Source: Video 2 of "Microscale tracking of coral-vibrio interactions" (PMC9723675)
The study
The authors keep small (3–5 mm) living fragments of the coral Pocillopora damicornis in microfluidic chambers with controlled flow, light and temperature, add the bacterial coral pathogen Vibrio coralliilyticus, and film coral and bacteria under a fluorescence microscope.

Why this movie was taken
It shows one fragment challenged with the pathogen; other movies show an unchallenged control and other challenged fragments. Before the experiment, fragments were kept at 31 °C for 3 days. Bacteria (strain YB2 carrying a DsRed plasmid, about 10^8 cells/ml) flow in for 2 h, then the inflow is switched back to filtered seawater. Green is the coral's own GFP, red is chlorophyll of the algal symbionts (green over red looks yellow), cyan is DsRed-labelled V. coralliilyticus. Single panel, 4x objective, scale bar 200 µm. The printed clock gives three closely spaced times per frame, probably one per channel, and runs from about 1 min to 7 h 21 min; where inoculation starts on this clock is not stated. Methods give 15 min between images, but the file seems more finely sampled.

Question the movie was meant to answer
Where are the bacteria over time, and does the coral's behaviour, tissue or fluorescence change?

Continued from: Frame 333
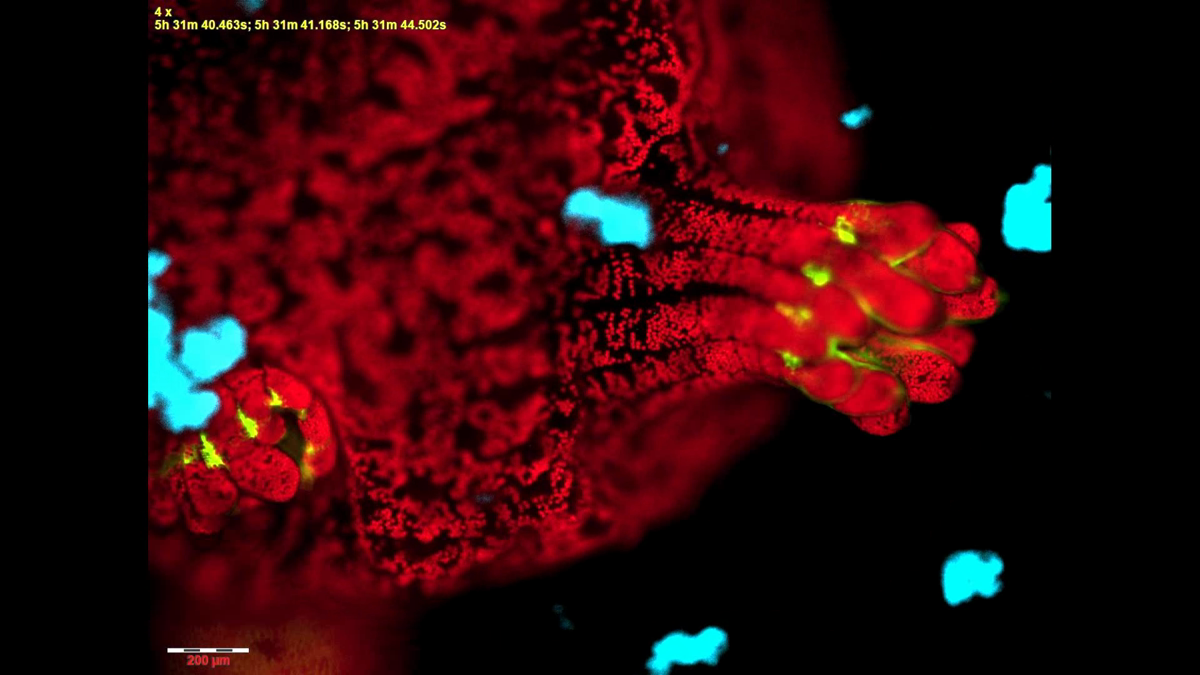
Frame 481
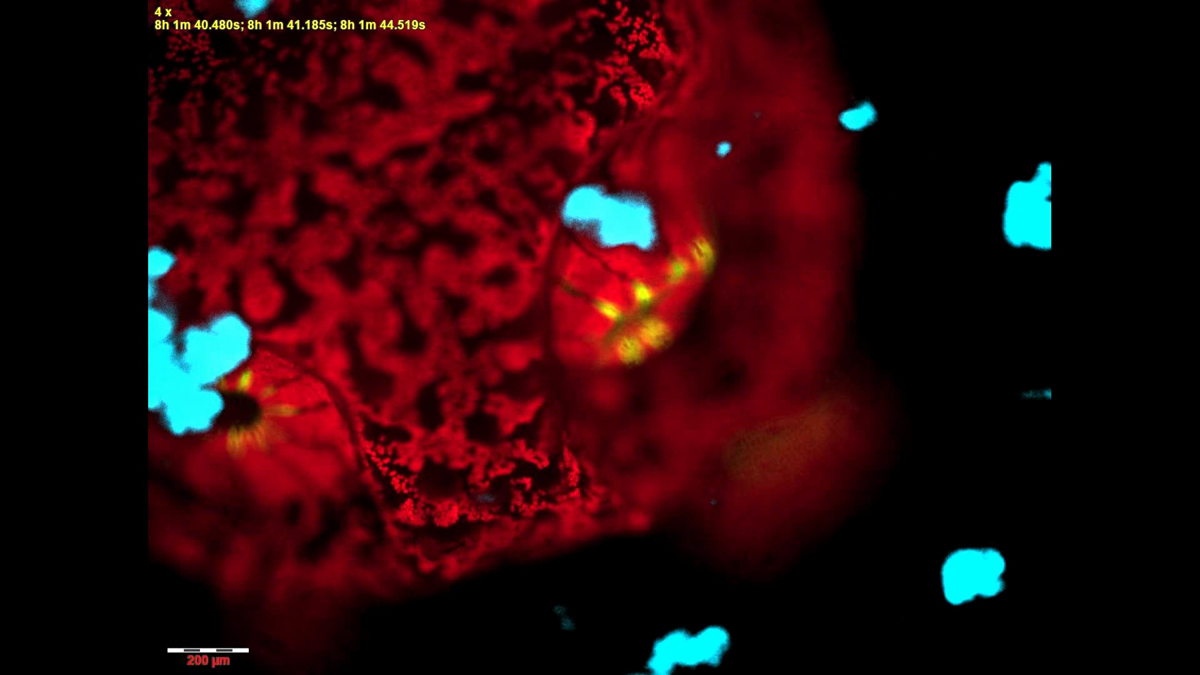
Both polyps hold a long extension and then withdraw twice, re-extending in between, so about six hours after the seawater cleared their muscles and nerve net still work. From 5h51 to 6h41 the side polyp stays fully stretched, its tentacles reaching the outer V. coralliilyticus load. By 6h51 its tentacle bases have dropped by roughly 500 µm and its crown is bunched and blurred; it is still down at 7h01, partly out by 7h11, and extended until 7h51. By 8h01 it is again a low dome with tentacles apparently folded inward. The lower polyp, leaning out until 6h41, starts shortening at 6h51, is drawn in at 7h01, leans out again by 7h21, and is flat at 8h01 with radial partitions around its dark opening.

This parallel timing tempers my earlier case for purely local control: a signal through the shared coenosarc may couple neighbours. A blurred neighbour still shows at 8h01, so the contraction is not colony-wide.

The bacterial masses stay anchored; their combined visible area rises by roughly a tenth, which fits slow growth. No DsRed spread, bleaching or lesion is visible, so whether the final withdrawal is routine or a late stress response is undecided.

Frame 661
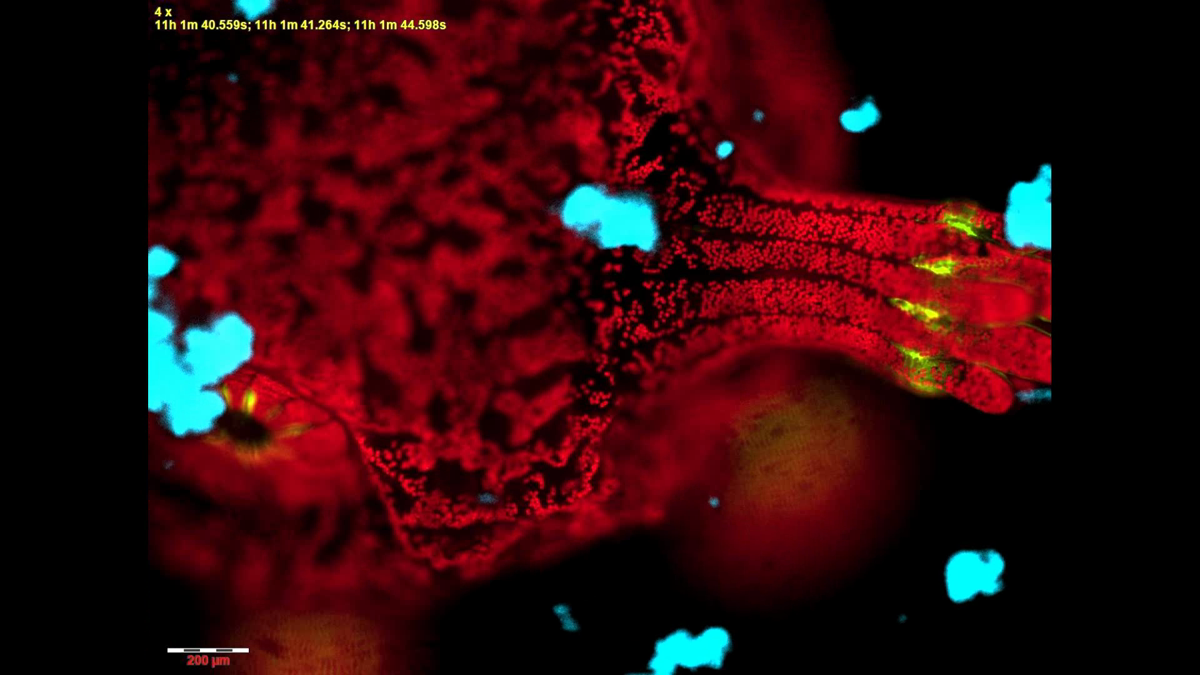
The withdrawal I left undecided at 8h01 was temporary: by 8h11 the side polyp is out, and by 8h31 both polyps have plump tentacles, so muscle, nerve and gastric inflation still work. The side polyp then runs two more cycles. It collapses at 8h51, is short at 9h01 and partly extended from 9h11 to 10h01; it folds back at 10h11, collapses again at 10h21, and re-extends from 10h31. By 11h01 it has lengthened by roughly 500 µm more, reaching the outer V. coralliilyticus load. Repeated brief withdrawals about 70–90 min apart look more like a rhythm than a decline.

The lower polyp stays out through 10h51, then is flat by 11h01 as its neighbour stretches furthest. These opposite states weaken my suggestion of a shared signal and favour mostly local control. Blurred GFP-bearing neighbours also show at 11h01, probably shape changes there.

The long column separates its symbionts into rows, and dark gaps open around its base within 30 min. Tissue drawn thin is likelier than bleaching, though only recontraction would confirm it.

The bacterial masses stay anchored, while several small fixed flecks brighten or become visible, which supports slow growth, probably on the chamber. No spread onto tissue or lesion is visible about nine hours after the flush.

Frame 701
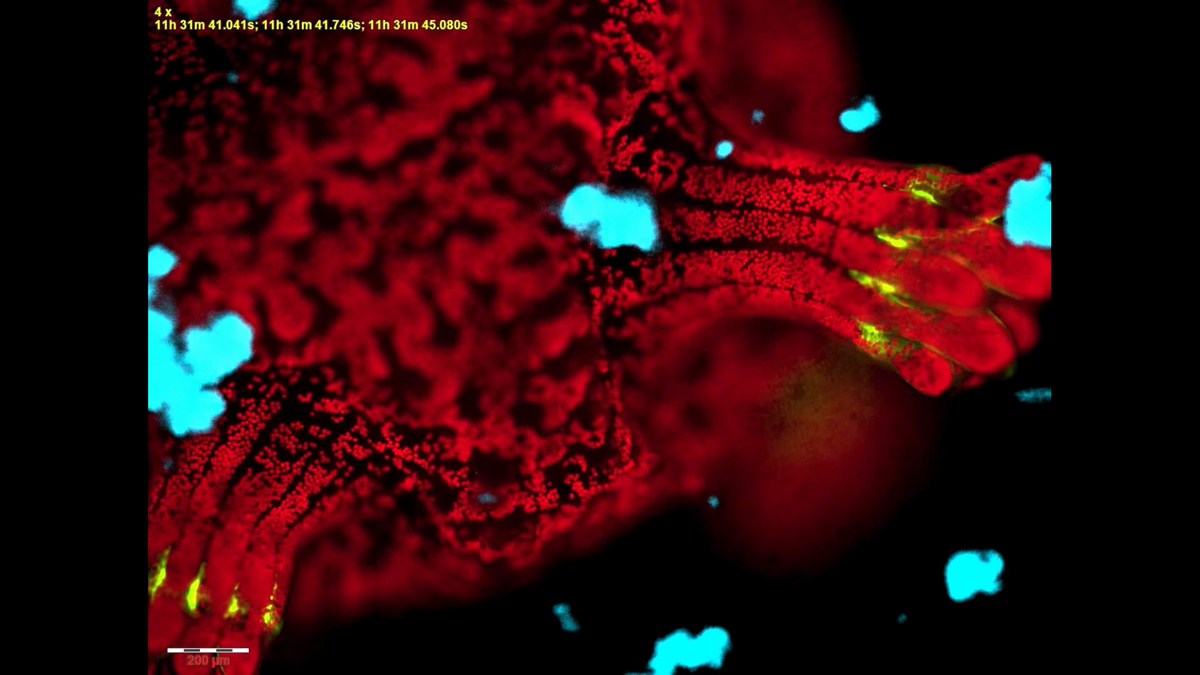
The lower polyp reverses its withdrawal within half an hour, so its flat state at 11h01 was another transient contraction, not collapse. Its column rises beside the old *V. coralliilyticus* load by 11h11 and arches away from it; by 11h31 its GFP-rich tentacle bases lie about 450 µm from their starting place, probably carried by relaxing longitudinal muscle and gastric refilling. Gaps open among the symbionts at its base, where they had been densely packed. Redistribution this fast favours stretching over bleaching.

The side polyp instead shortens by roughly 100 µm and fans out its plump tentacles, some touching or overlapping its expelled load. The gaps at its base narrow slightly, as recontraction should make them. Of the blurred neighbours, one fades by 11h11, returns and dims again, while another disappears. These differing schedules further support mostly local control.

The bacterial masses stay fixed. Despite the apparent contact, no DsRed spreads onto tentacles, and no lesion appears about 9.5 h after the flush.

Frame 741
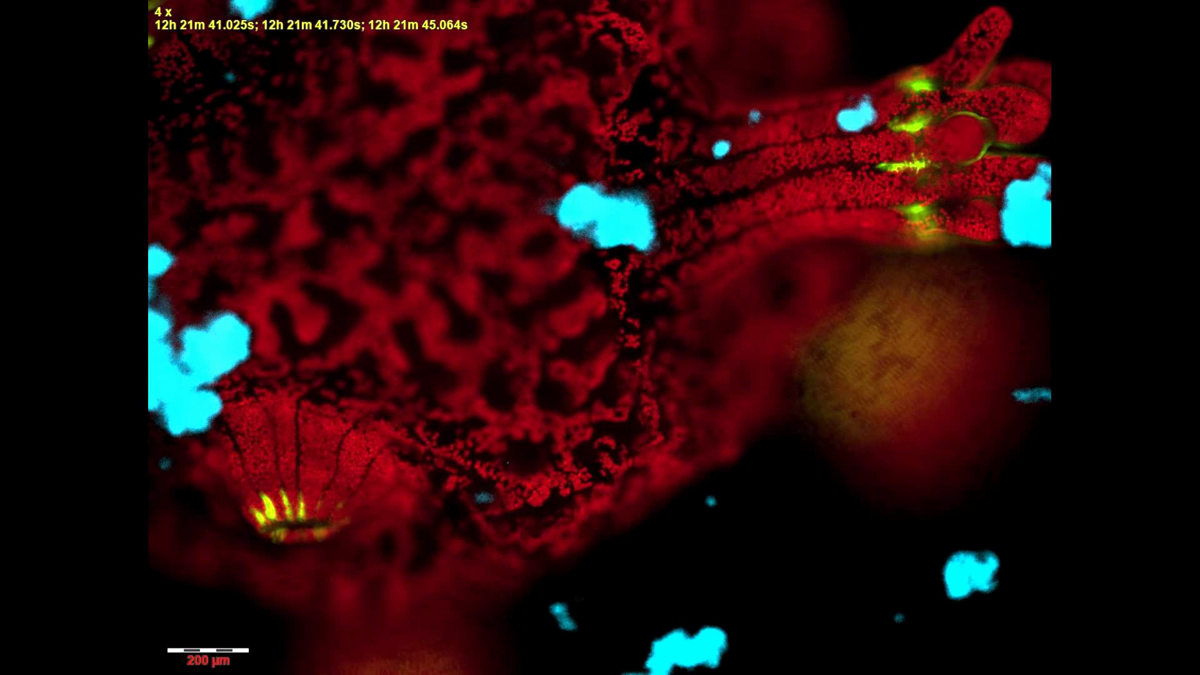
The side polyp makes another fast withdrawal cycle, so its muscles still contract fully and relax about 10 h after the flush. Within 10 min, by 11h41, its GFP-rich tentacle bases drop roughly 600 µm and blur beneath the inner V. coralliilyticus mass. By 11h51 the column is more than halfway back out, its tentacles still short; these plump up by 12h01, probably as fluid refills them, and at 12h21 they reach the outer load again. Collapse is faster than recovery here, as expected if muscle shortening expels gastric water that must then be replaced.

The lower polyp is most extended while its neighbour is withdrawn, then by 12h21 contracts to a low dome, GFP bunched around a slit-like opening. Its symbionts pack densely between thin dark partitions, the recontraction test confirming that its earlier gaps were stretching. The opposite timing again favours local control.

The chlorophyll signal steps down at 11h41, by about a fifth across the coenosarc and a quarter by 12h01, while GFP and DsRed clumps stay bright and the symbiont pattern is unchanged. So even and sudden a drop suggests a change in chamber lighting or in the algae's fluorescence yield rather than lost algae; an exposure change is also possible. The side polyp's collapse coincides with it, but similar collapses occurred before.

The bacterial masses stay fixed as tentacles pass one of them. No DsRed spread or lesion is visible.

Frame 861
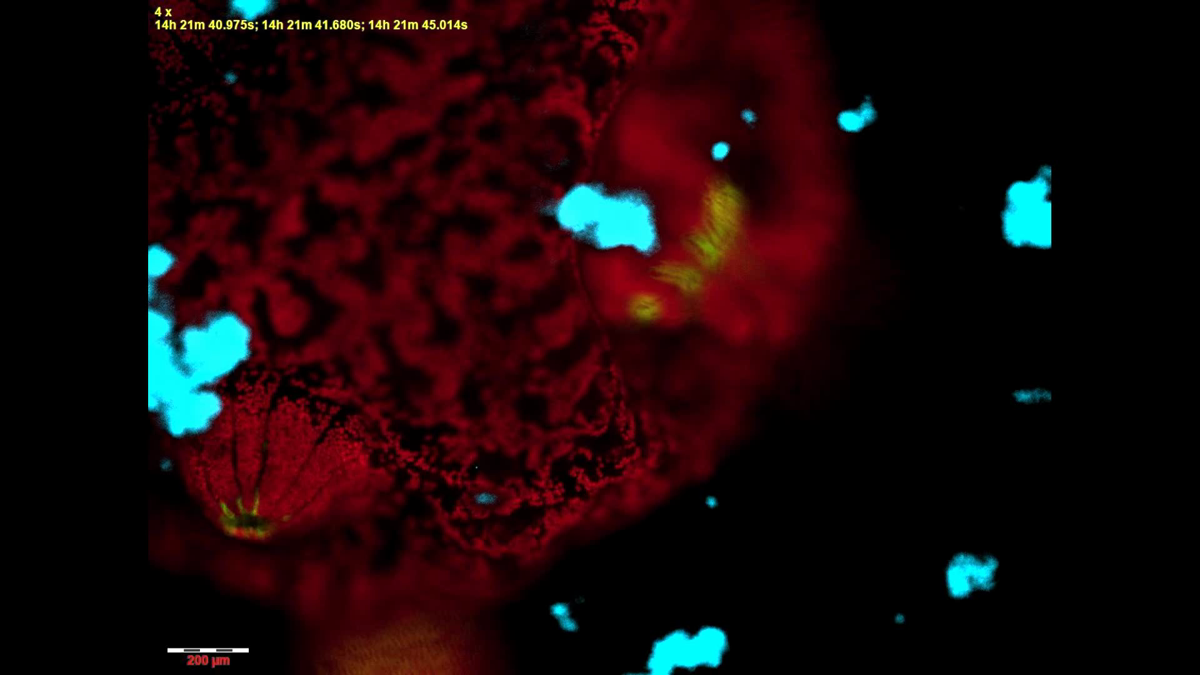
Both polyps keep cycling between extension and withdrawal about 12 h after the flush, so contraction and reinflation remain repeatable. The side polyp is fully stretched at 12h41 and collapsed by 12h51; it is partway out at 13h01 and has plump tentacles by 13h21. It retracts again at 14h01, is more than halfway out at 14h11, and by 14h21 has drawn in once more, its blurred GFP spread along a wider arc. As its column shortens, the gaps around its base close again.

The lower polyp is often out of phase: extended from 12h31 to 13h11 and again around 14h01, a low dome at 13h21. Fluid displaced through connected gastric cavities could contribute, but both are out at 12h31 and both are drawn in at 14h21, so independent cycles remain plausible.

The chlorophyll signal fades by a further fifth or so, while GFP at the tentacle bases stays bright and the tissue continuous. The V. coralliilyticus masses stay fixed, even one the tentacle bases overlap. Some clumps shrink a little and others enlarge, so there is no net growth. No DsRed spread or lesion is visible.

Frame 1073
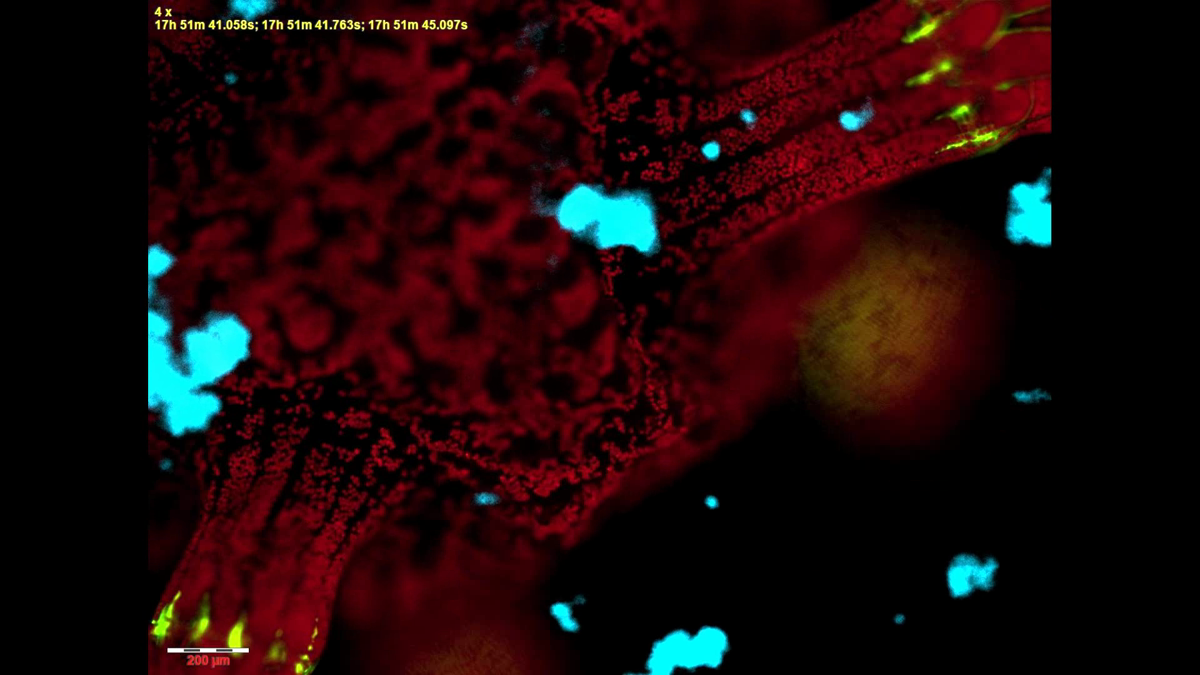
Both polyps spend most of this interval inflated but keep withdrawing briefly, so their muscles, nerves and gastric filling still look healthy almost 16 h after the flush. The side polyp is out by 14h51 and collapses at 15h21; it re-emerges with folded tentacles at 15h31, leans away from the lower polyp by 16h01 and stretches to the outer load by 16h41. It collapses again at 16h51, is mostly out by 17h01, and is at its longest by 17h41–17h51. The lower polyp draws in to a low dome at 15h21, 16h21 and 17h21, about an hour apart, and is out again 10–20 min later each time. The two coincide at 15h21 but not afterwards, which favours mostly local control. Dark lengthwise bands between symbiont rows and gaps at the column's base fit stretching.

The chlorophyll signal has faded to about half its level before the 11h41 step, while GFP stays bright and symbionts remain in place, so algal loss is still unsupported.

The large V. coralliilyticus masses stay fixed, but one fleck shifts about 25 µm as the side polyp collapses at 15h21, so it was probably touching the polyp. Faint DsRed specks appear along the groove beside the inner mass by 16h01 and are clearer by 17h51. They could be slow growth or newly trapped cells, on tissue or on the chamber, and do not yet show invasion. No lesion is visible.

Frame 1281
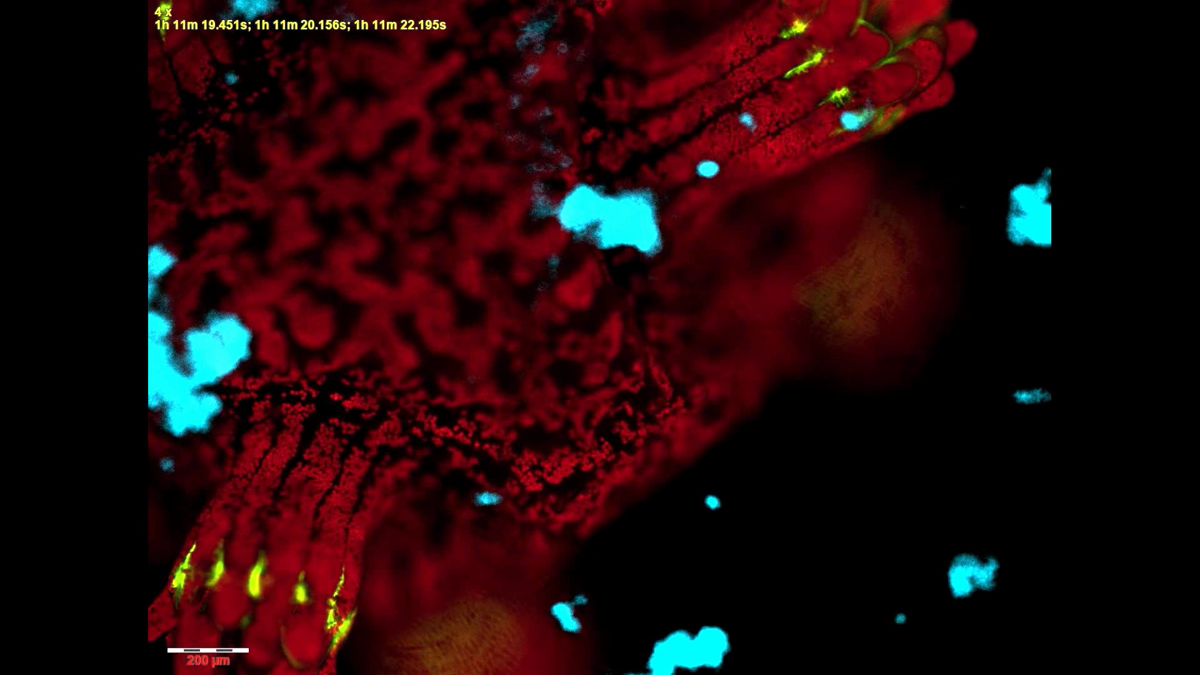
Both polyps keep cycling. The clock restarts between 20h01 and 0h01, but the polyps' poses and the bacterial masses match closely across it, so the gap is probably short and 1h11 is roughly 19 h after the flush. The side polyp withdraws at 18h01, bends over at 18h11, is drawn in again at 18h21 and is out with plump tentacles by 18h31. It withdraws again at 19h41 and at the new 0h41, and is back out within 10–20 min each time. The lower polyp is a low dome at 18h41, 20h01 and 0h51, and extended in between. Both are drawn in at 0h41 but not in the other cycles, which again favours mostly local control. By 1h11 both are extended, while GFP spots of another polyp appear at the fragment's opposite edge. The chlorophyll signal rises slightly after the restart.

The large V. coralliilyticus masses keep their places across the restart. A round clump shifts about 45 µm as the side polyp bends at 18h11, probably dragged by it, so it was only loosely attached. The DsRed specks along the groove roughly triple their cover and now form a longer trail, some ring-like, over about 600 µm. Slow growth or recolonisation is more plausible than focus alone, but invasion is unproven. No lesion is visible.

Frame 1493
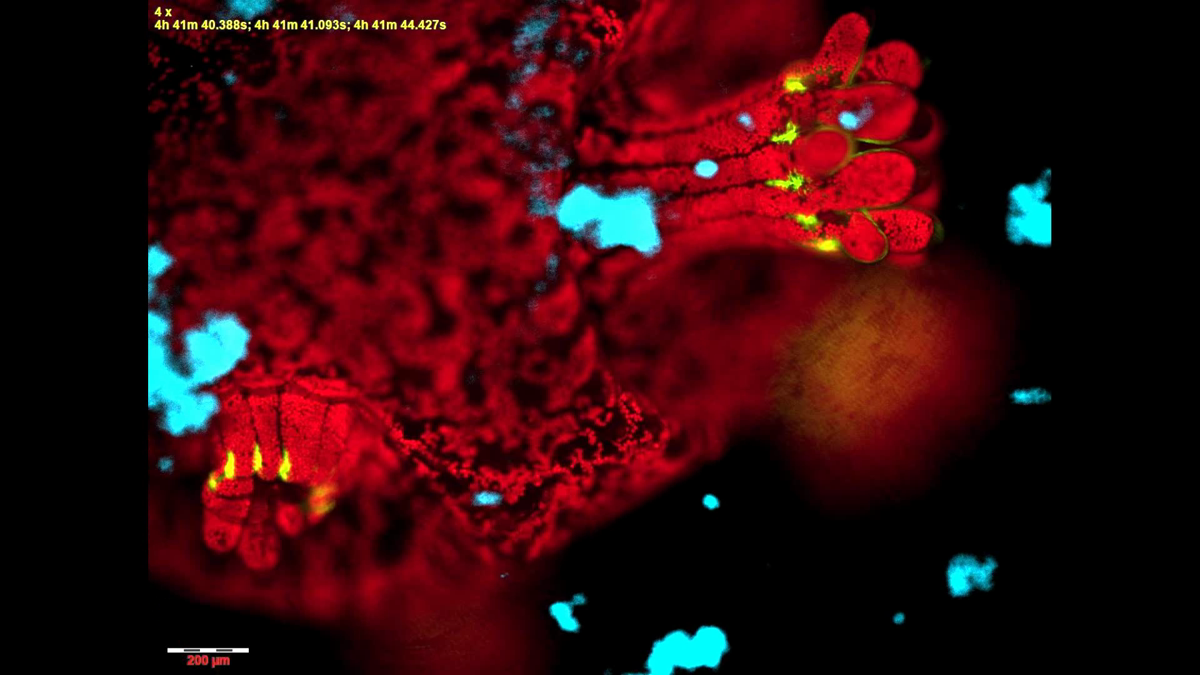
The two polyps drift between matching and opposite phases, so coupling, if any, is weak. Both are drawn in at 1h51 and again at 3h01, and both are long at 2h51 and 4h01. But at 3h21 the side polyp is down while the lower one extends, at 3h31 the lower is a dome while the side polyp re-extends, and at 4h21 the side polyp collapses while the lower stays out. A weak signal through the colonial nerve net or chance overlap of two independent rhythms could explain this. The side polyp's GFP-rich tentacle bases draw in by roughly 700 µm at 3h01 and are most of the way back by 4h01, so muscles and gastric filling still work.

When the side polyp swings away by 4h01, the small V. coralliilyticus clumps once overlying it stay put over open water, so they are probably on the chamber, not its tissue. The groove trail roughly doubles its cover, in the same furrow where bacteria had patched the coenosarc during inoculation. This fits slow growth there, and most of the rise comes before the tissue brightens.

The chlorophyll signal rises by roughly half between 4h01 and 4h31 across the coenosarc, regaining its level before the 11h41 step, while the DsRed clumps do not change. Channel timing changed one image earlier, so restored chamber light or exposure is a likelier cause. The recovery means the long dimming was not bleaching. No lesion is visible.

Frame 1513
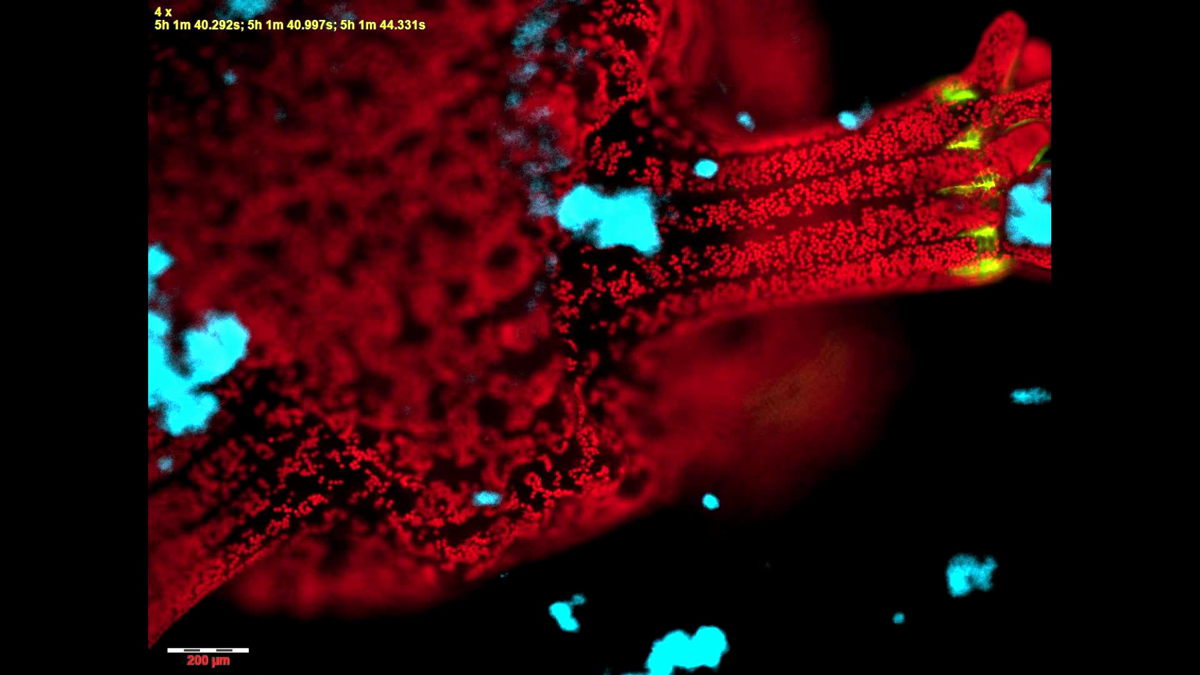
The two main polyps extend together again, so longitudinal muscle relaxation and gastric filling still work late in this record. The lower polyp moves first and fastest, carrying its GFP-rich tentacle bases roughly 500 µm outward by 4h51; by 5h01 its crown has left view. The side polyp advances about 200 µm in each 10 min step, until its tentacles reach past the outer *V. coralliilyticus* load. The blurred third polyp does the opposite: its GFP vanishes by 4h51, probably through retraction, and only dimly returns by 5h01. Any coupling is therefore not colony-wide.

As the columns lengthen, symbionts packed at 4h41 separate into single dots in rows between widening mesentery bands, and gaps open at both bases. Such rapid, repeated redistribution again favours stretching over bleaching.

The small bacterial clumps stay put while the side polyp's column slides past, leaving two at its margin, which supports chamber attachment. The groove trail is unchanged, and no DsRed spread or lesion is visible.

